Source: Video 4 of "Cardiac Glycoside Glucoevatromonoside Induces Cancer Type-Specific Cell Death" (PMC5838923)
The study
The authors treat cultured human cancer cells with GEV, a plant compound of the cardiac glycoside family, and test how it affects growth and survival, alone or with inhibitors of particular cell death pathways.

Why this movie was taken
It belongs to a set on A549 human lung cancer cells (untreated, GEV, etoposide, z-VAD, GEV plus z-VAD). By file number this is z-VAD alone (50 µM), a pan-caspase inhibitor, without GEV. No treatment is printed in the frames, and the supplement's video numbering contains a duplicate further on, so the treatment is not fully certain. Single panel, label-free brightfield-type images in grey from an IncuCyte live-cell imager; no fluorescent marker. One image every 3 h for 72 h; the usable frames run from clock day 2, 6:00 to day 3, 0:00 (54 to 72 h if counted from day 0). Scale bar 400 µm.

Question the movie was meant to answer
How do the number, shape and attachment of A549 cells change over time in this condition?

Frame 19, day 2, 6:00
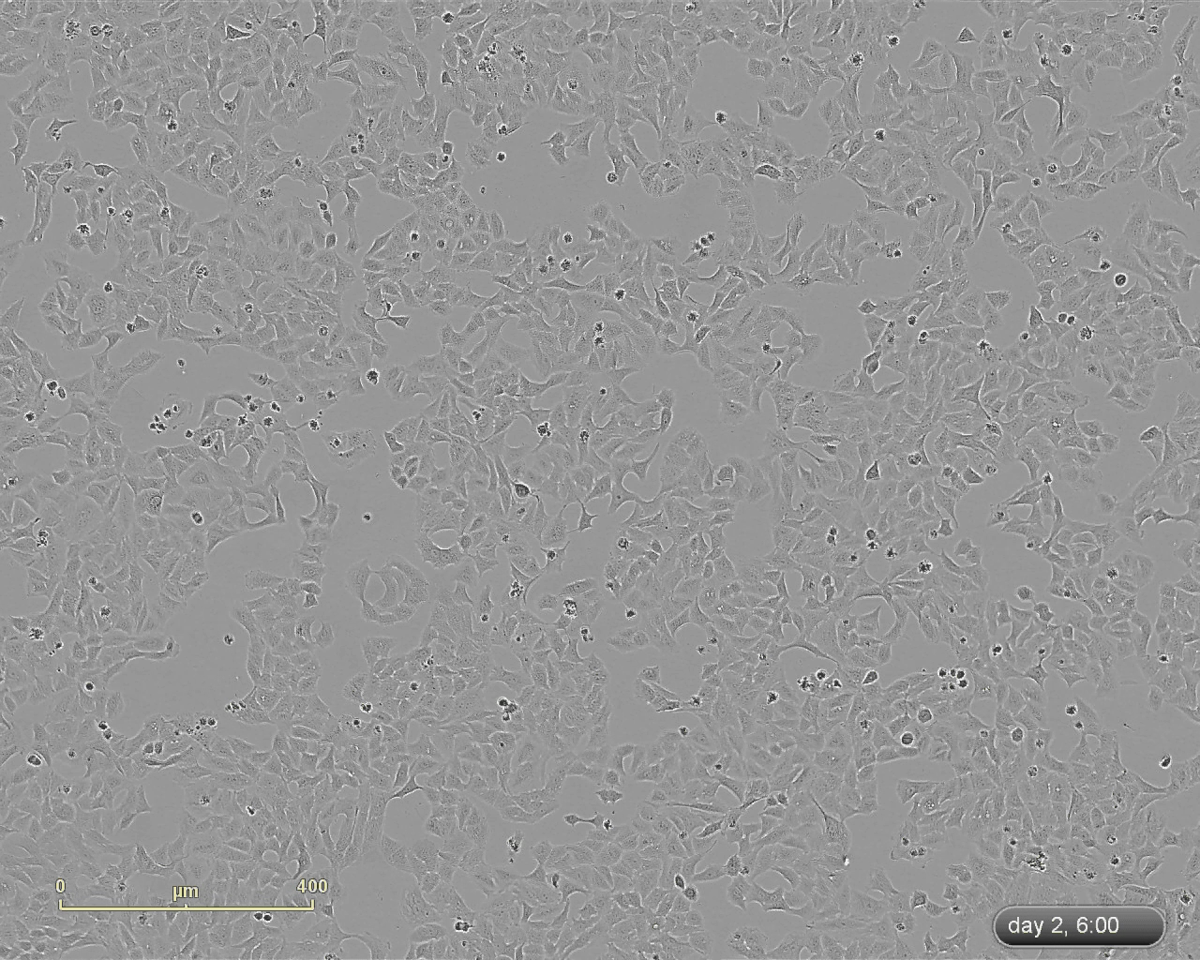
A549 cells are human lung adenocarcinoma cells that grow as a flat epithelial layer. They grip the dish through integrin adhesions, spread with their actin cytoskeleton, crawl into free space, and round up briefly to divide. Here most are spread and polygonal, joined in sheets and bridges that leave only about a tenth of the surface bare, against more than a quarter when recording began. After 54 hours the population has therefore grown and spread well, with elongated or pointed cells bordering the remaining gaps.

Scattered through it are compact round cells and knobbly clusters of small bodies. The layer is still dividing: one smooth round cell beside a lower gap carries a straight dark bar across its middle, the aligned chromosomes of a metaphase plate, and similar smooth cells nearby are probably mitotic too. The lumpy, fragmented ones look like dying cells or their remains.

If the file numbering is right, these cells carry z-VAD, which binds the active site of caspases and blocks the proteases that normally dismantle an apoptotic cell. Without GEV, this is the control asking whether caspase inhibition itself harms growth or adhesion. The apoptotic-looking clusters do not refute inhibition: some could be old, or they could reflect incomplete block or caspase-independent death. GEV, by contrast, would be expected to inhibit the Na+/K+-ATPase and disturb ion balance. The coming frames should show whether division and spreading outpace loss.

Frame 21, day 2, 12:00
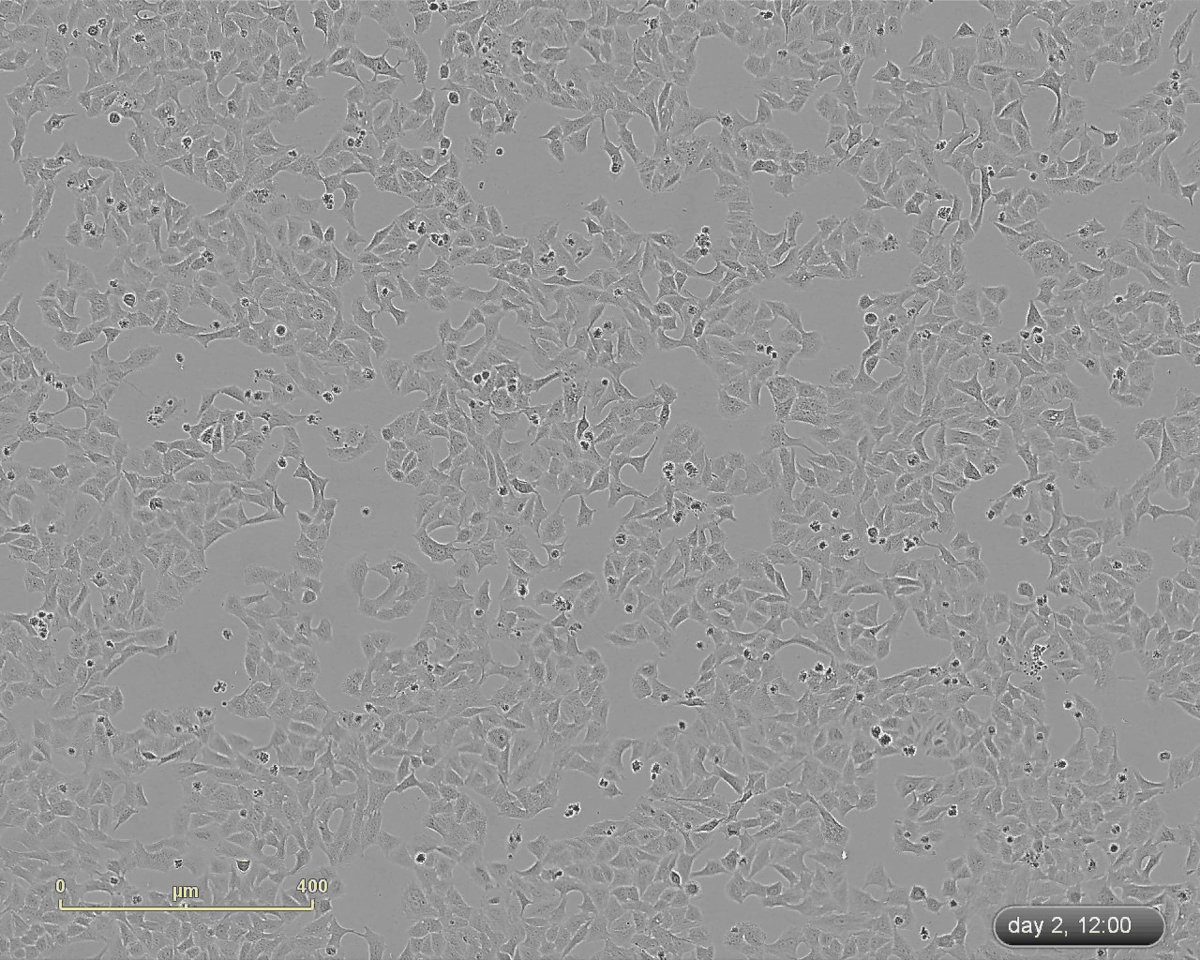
The A549 layer still holds and even gains a little ground over these six hours: spread cells keep their adhesions and neighbour contacts, and the bare surface shrinks slightly, from about 11.5 to 11%, while individual cells turn over within it. The large gaps keep much the same outlines, so neither rapid closure nor mass detachment is under way. At gap edges, cells change shape and relax or remake contacts; the ring-like group opens wider around its central space, probably as actomyosin tension and crawling reshape its cells.

Division continues. The metaphase cell and its smooth round neighbours have flattened back among spread cells, as expected once mitosis ends. In the central sheet, small smooth round bodies now sit side by side in pairs where cells were flat before, the arrangement of daughters that have just divided.

Death runs alongside it. Lumpy bodies now sit where none were obvious, including on the ring-like group, while many older remains persist, and compact bodies overall are about a quarter more numerous. Some of that rise is mitotic rounding, and loose debris could also have drifted in. If z-VAD is present, these shapes alone cannot distinguish incomplete caspase block from caspase-independent death.

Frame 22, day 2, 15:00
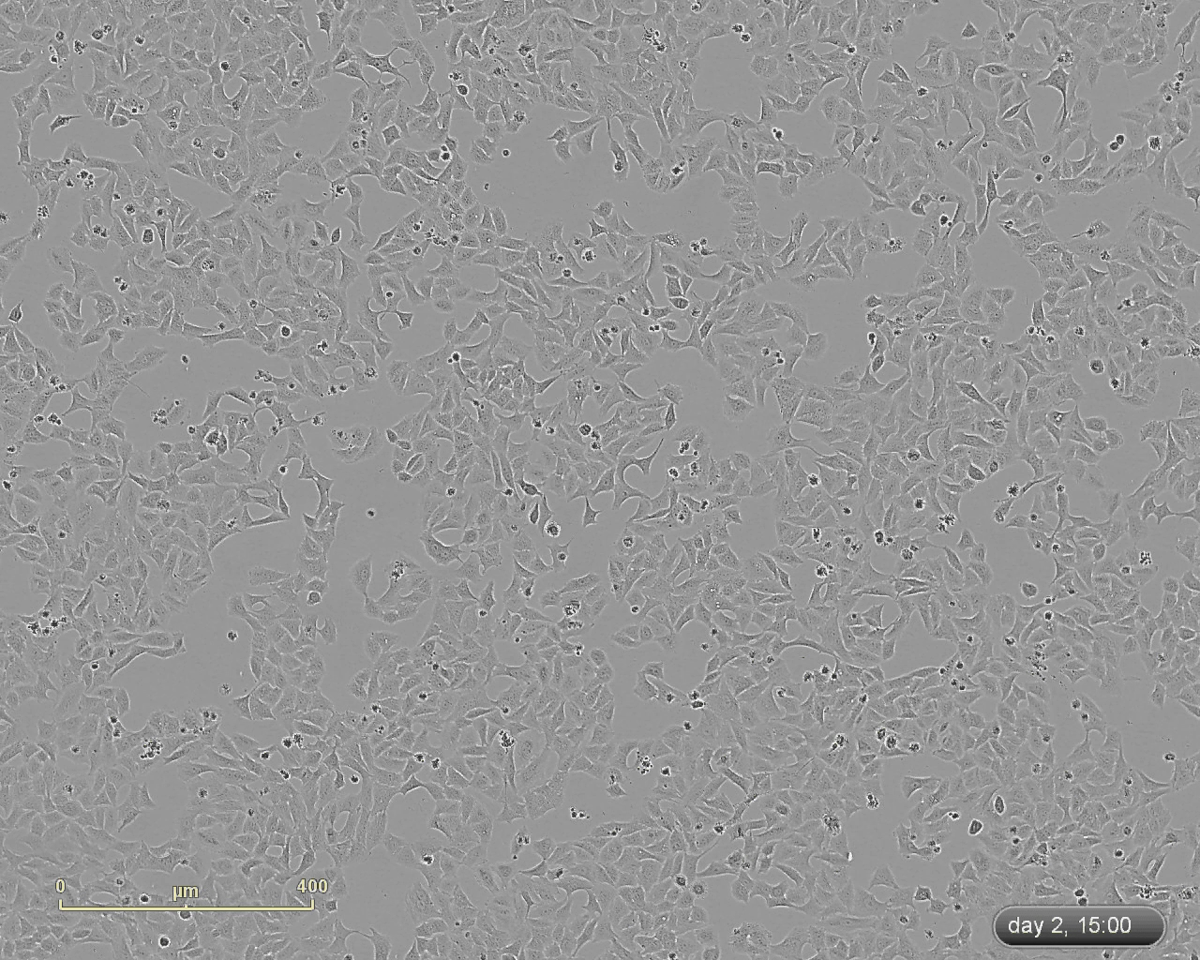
Individual A549 cells are still being lost while the sheet around them stays anchored; the larger gaps keep their outlines, the bare surface does not change, and most cells remain spread. At the edge of the small gap in the middle of the layer, an oval, spread cell gives way to a compact, lumpy, bright-rimmed body, which suggests it lost adhesion and began dying within three hours. The ring-like group is now open on one side, beside an enlarged cluster of lumpy bodies. Death of a member cell probably broke the ring, though traction from its neighbours could also have pulled the contact apart.

Renewal goes on at the same time. In the central sheet, the paired smooth bodies have gone and small spread cells occupy the spot, most likely daughters that have re-attached and flattened after dividing.

In classical apoptosis, caspases cleave ROCK1, and the active fragment drives the actomyosin contraction behind blebbing (PMC11139034). Lumpy bodies still forming would therefore mean, if z-VAD is present, incomplete block or another death route; shape alone cannot decide.

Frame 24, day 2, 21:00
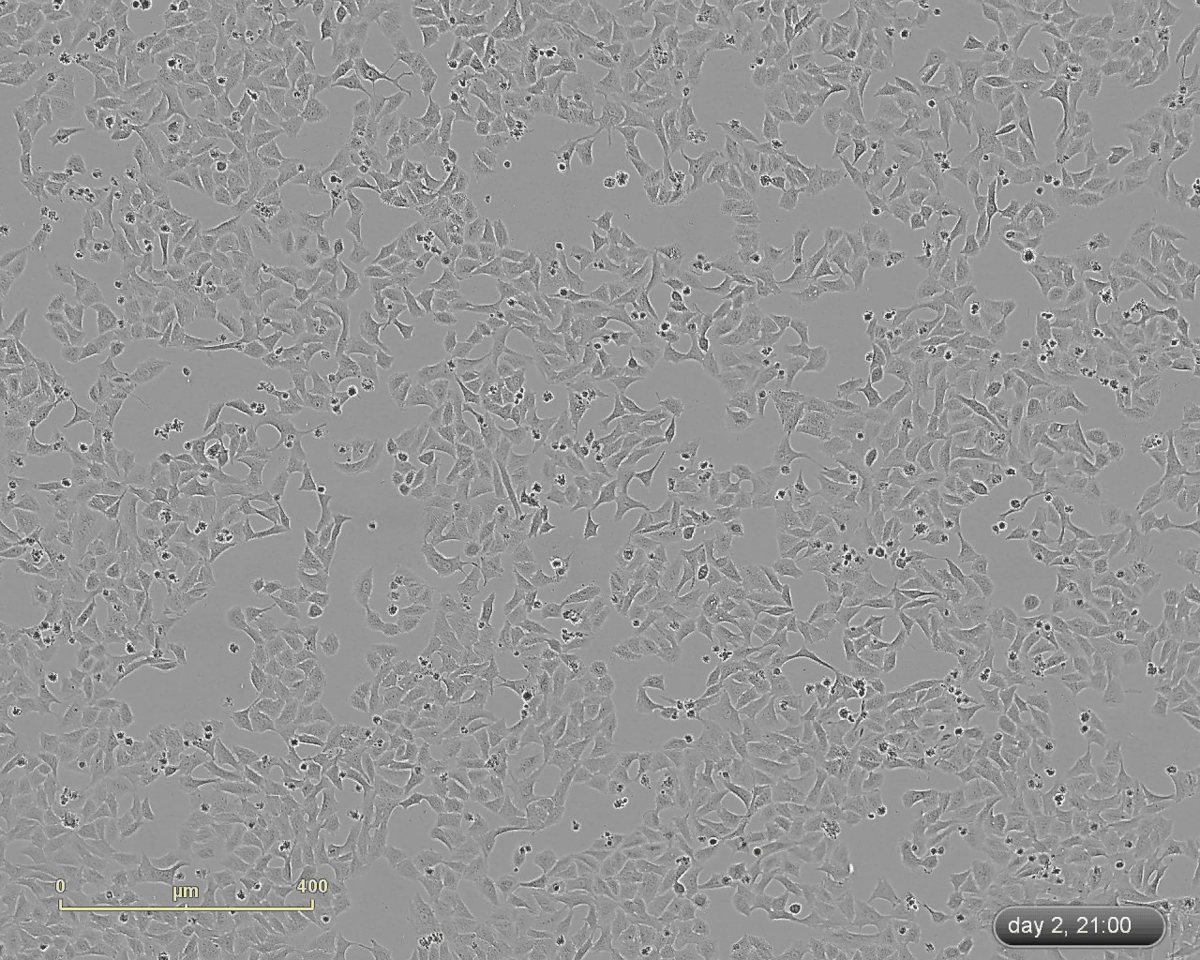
Death in the A549 layer is now speeding up: compact bodies are about one and a half times as numerous as six hours ago, and new ones appear faster than before rather than old ones merely piling up. Most of the layer is still anchored, and survivors still hold the surface, for the bare area as a whole has not grown. In the narrow bridge beside the ring-like group, broad cells become slender, and beside its lower end some contract into small rounded bodies, one tethered by a thin process. This suggests weakening adhesions under continued actomyosin tension, though migrating cells also narrow. The small island above has lost part of its flat outline, leaving a crescent-shaped cell beside lumpy remains. The ring stays open as its cluster disperses into separate bodies.

Some rounded cells may be mitotic, but the lumpy ones point to death. z-VAD alone kills some lines, such as L929, through RIPK1, RIPK3 and autocrine TNF (PMC3994006), but necroptosis typically swells and ruptures cells. These shrunken, knobbly forms look more apoptotic. The study's untreated A549 cells also begin to accumulate such bodies at this hour, so ageing of the culture is a likelier driver than the inhibitor, and z-VAD, if present, is not suppressing it fully.

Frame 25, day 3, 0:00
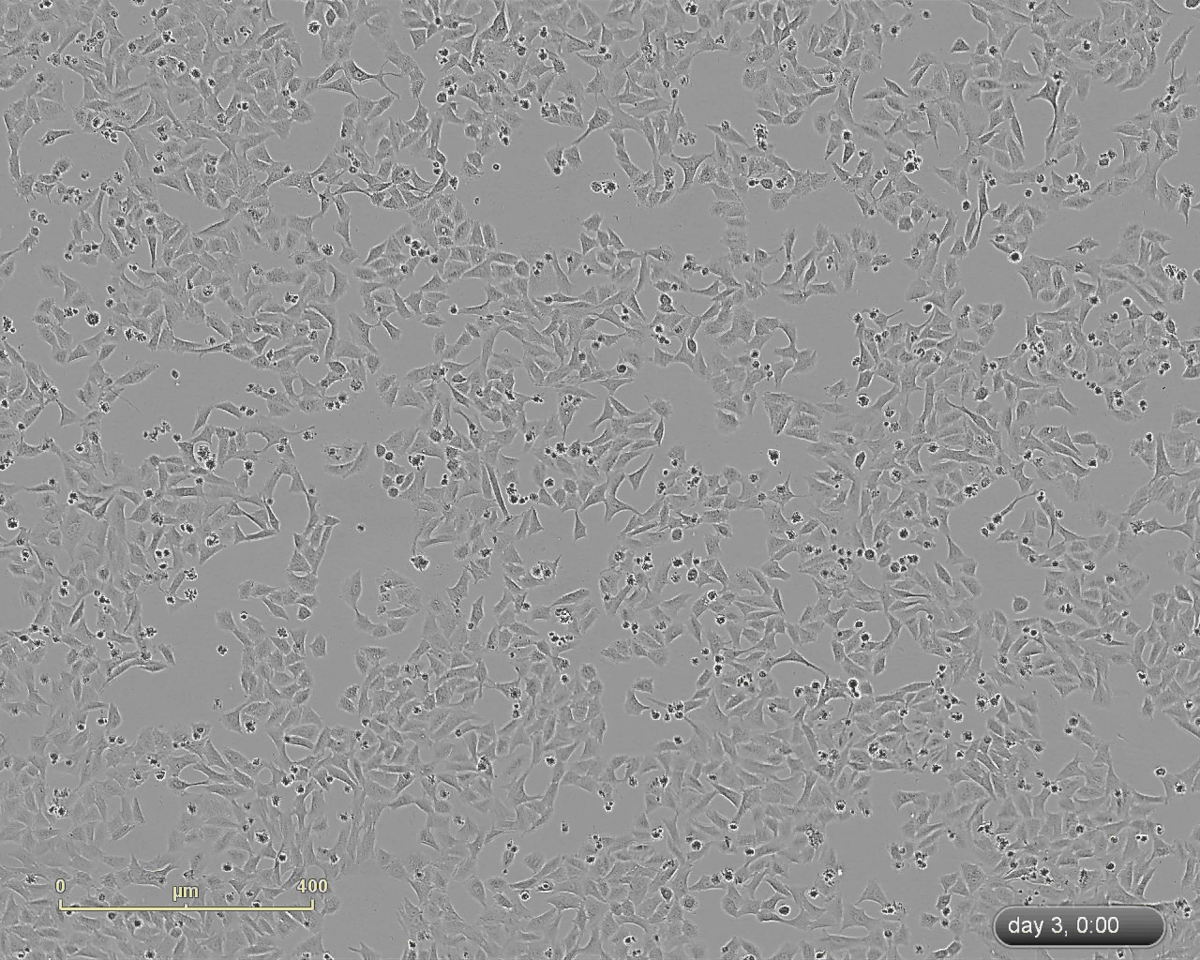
A549 cells keep dying one by one, and loss now outpaces spreading: compact bodies rise by almost a third in three hours throughout the layer, and the bare surface grows for the first time here, from about 11 to 11.5%. Three cells show it. At the edge of the right-hand gap, a cell that had stayed smooth and oval for at least 12 hours, far longer than a normal mitosis, becomes a dark, knobbly body. Bordering the left-hand gap above the ring-like group, a broad cell that was still flat, with a clear nucleus, is now a knobbly ball. Beside the upper gap, a spread cell with a long process gives way to an isolated lumpy body; just below it, a cell already contracted at 21:00 remains a spiky star on thin retraction fibres. The stretched cell in the right-hand gap looks beaded, partly because remains already beside it now lie against it.

Nearby cells remain spread, and a lone round cell in the gap stays attached, so neither sheet collapse nor closure follows.

Blebbed, shrunken death still fits poorly with full caspase block. Untreated cells of the same study show a similar surge at this hour, so crowding or exhausted medium probably drives it; if z-VAD is present, it neither clearly causes nor prevents it. Caspase-3 or PARP cleavage would show whether the block was complete.

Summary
A549 cells hold a flat layer through integrin adhesions and neighbour contacts, and actomyosin tension and crawling reshape its edges. Its size depends on division balancing loss. At day 2, 6:00, spread, polygonal cells leave only about 11.5% of the surface bare, with lumpy remains and mitotic cells among them, one showing a metaphase plate. Through 12:00 the layer gains slightly, and paired round daughters appear in the central sheet. By 15:00 these have probably re-spread, while a spread edge cell becomes a lumpy body and the ring-like group opens. By 21:00 lumpy bodies are much more numerous and cells in the bridge narrow, yet the bare area is unchanged. By day 3, 0:00, compact bodies are about 2.6 times as numerous as at 6:00 and the bare area is back near 11.5%, yet most survivors remain attached. Loss is therefore an accelerating, cell-by-cell death without collapse of the sheet. The knobbly bodies resemble apoptosis, which fully effective z-VAD should largely suppress, but the study's untreated A549 cells show a similar late surge, so ageing of the crowded culture is the likelier driver.

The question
The movie answers this largely. Over the first 54 hours of the file the layer fills in, with bare surface falling from about 28 to 11.5%; it then plateaus and slips back slightly in the last three hours. Many survivors stay polygonal, but more become slender, shrunken or lumpy after 15:00. Attachment fails in individual cells while most of the layer holds; comparing 6:00 with day 3, 0:00 shows this best. Metaphase and paired daughters show that cells divide, but three-hour steps miss most mitoses, so the division rate is unknown. The untreated movie follows nearly the same course. Cells with GEV, or GEV plus z-VAD, are mostly rounded long before this, so the present cells clearly lack GEV. That fits z-VAD alone with little effect of its own, although resemblance to untreated cells cannot prove the inhibitor was present, each condition is one field, and a solvent control is lacking.

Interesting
First, the layer leaves its large gaps open for 18 hours although cells are still dividing. Untreated cells also keep their gaps and stop filling at about the same time, so the inhibitor is probably not the cause. Rising death may offset division, or crowded cells in spent medium may migrate less; EdU labelling, single-cell tracking and a medium change would separate these.

Second, the same smooth round cell sits in the right-hand gap in every frame and can be followed back to day 0, 21:00, about 51 hours. That is far too long for mitosis, and it never fragments as its dying neighbours do. It is probably alive, attached and poorly spread; why it fails to spread or join the nearby layer is a guess. A viability dye and an actin or adhesion marker would tell.

Third, dead bodies both linger and form faster. From one image to the next roughly two thirds to four fifths of compact bodies stay in place, and nearly half of those at 6:00 still have a body at the same spot at day 3, 0:00; meanwhile newly appearing bodies rise from about 80 to over 200 per three hours. These counts include some mitotic cells and fragments. Poor clearance by living neighbours is a guess; labelling dying cells with a pH-sensitive dye would measure engulfment.

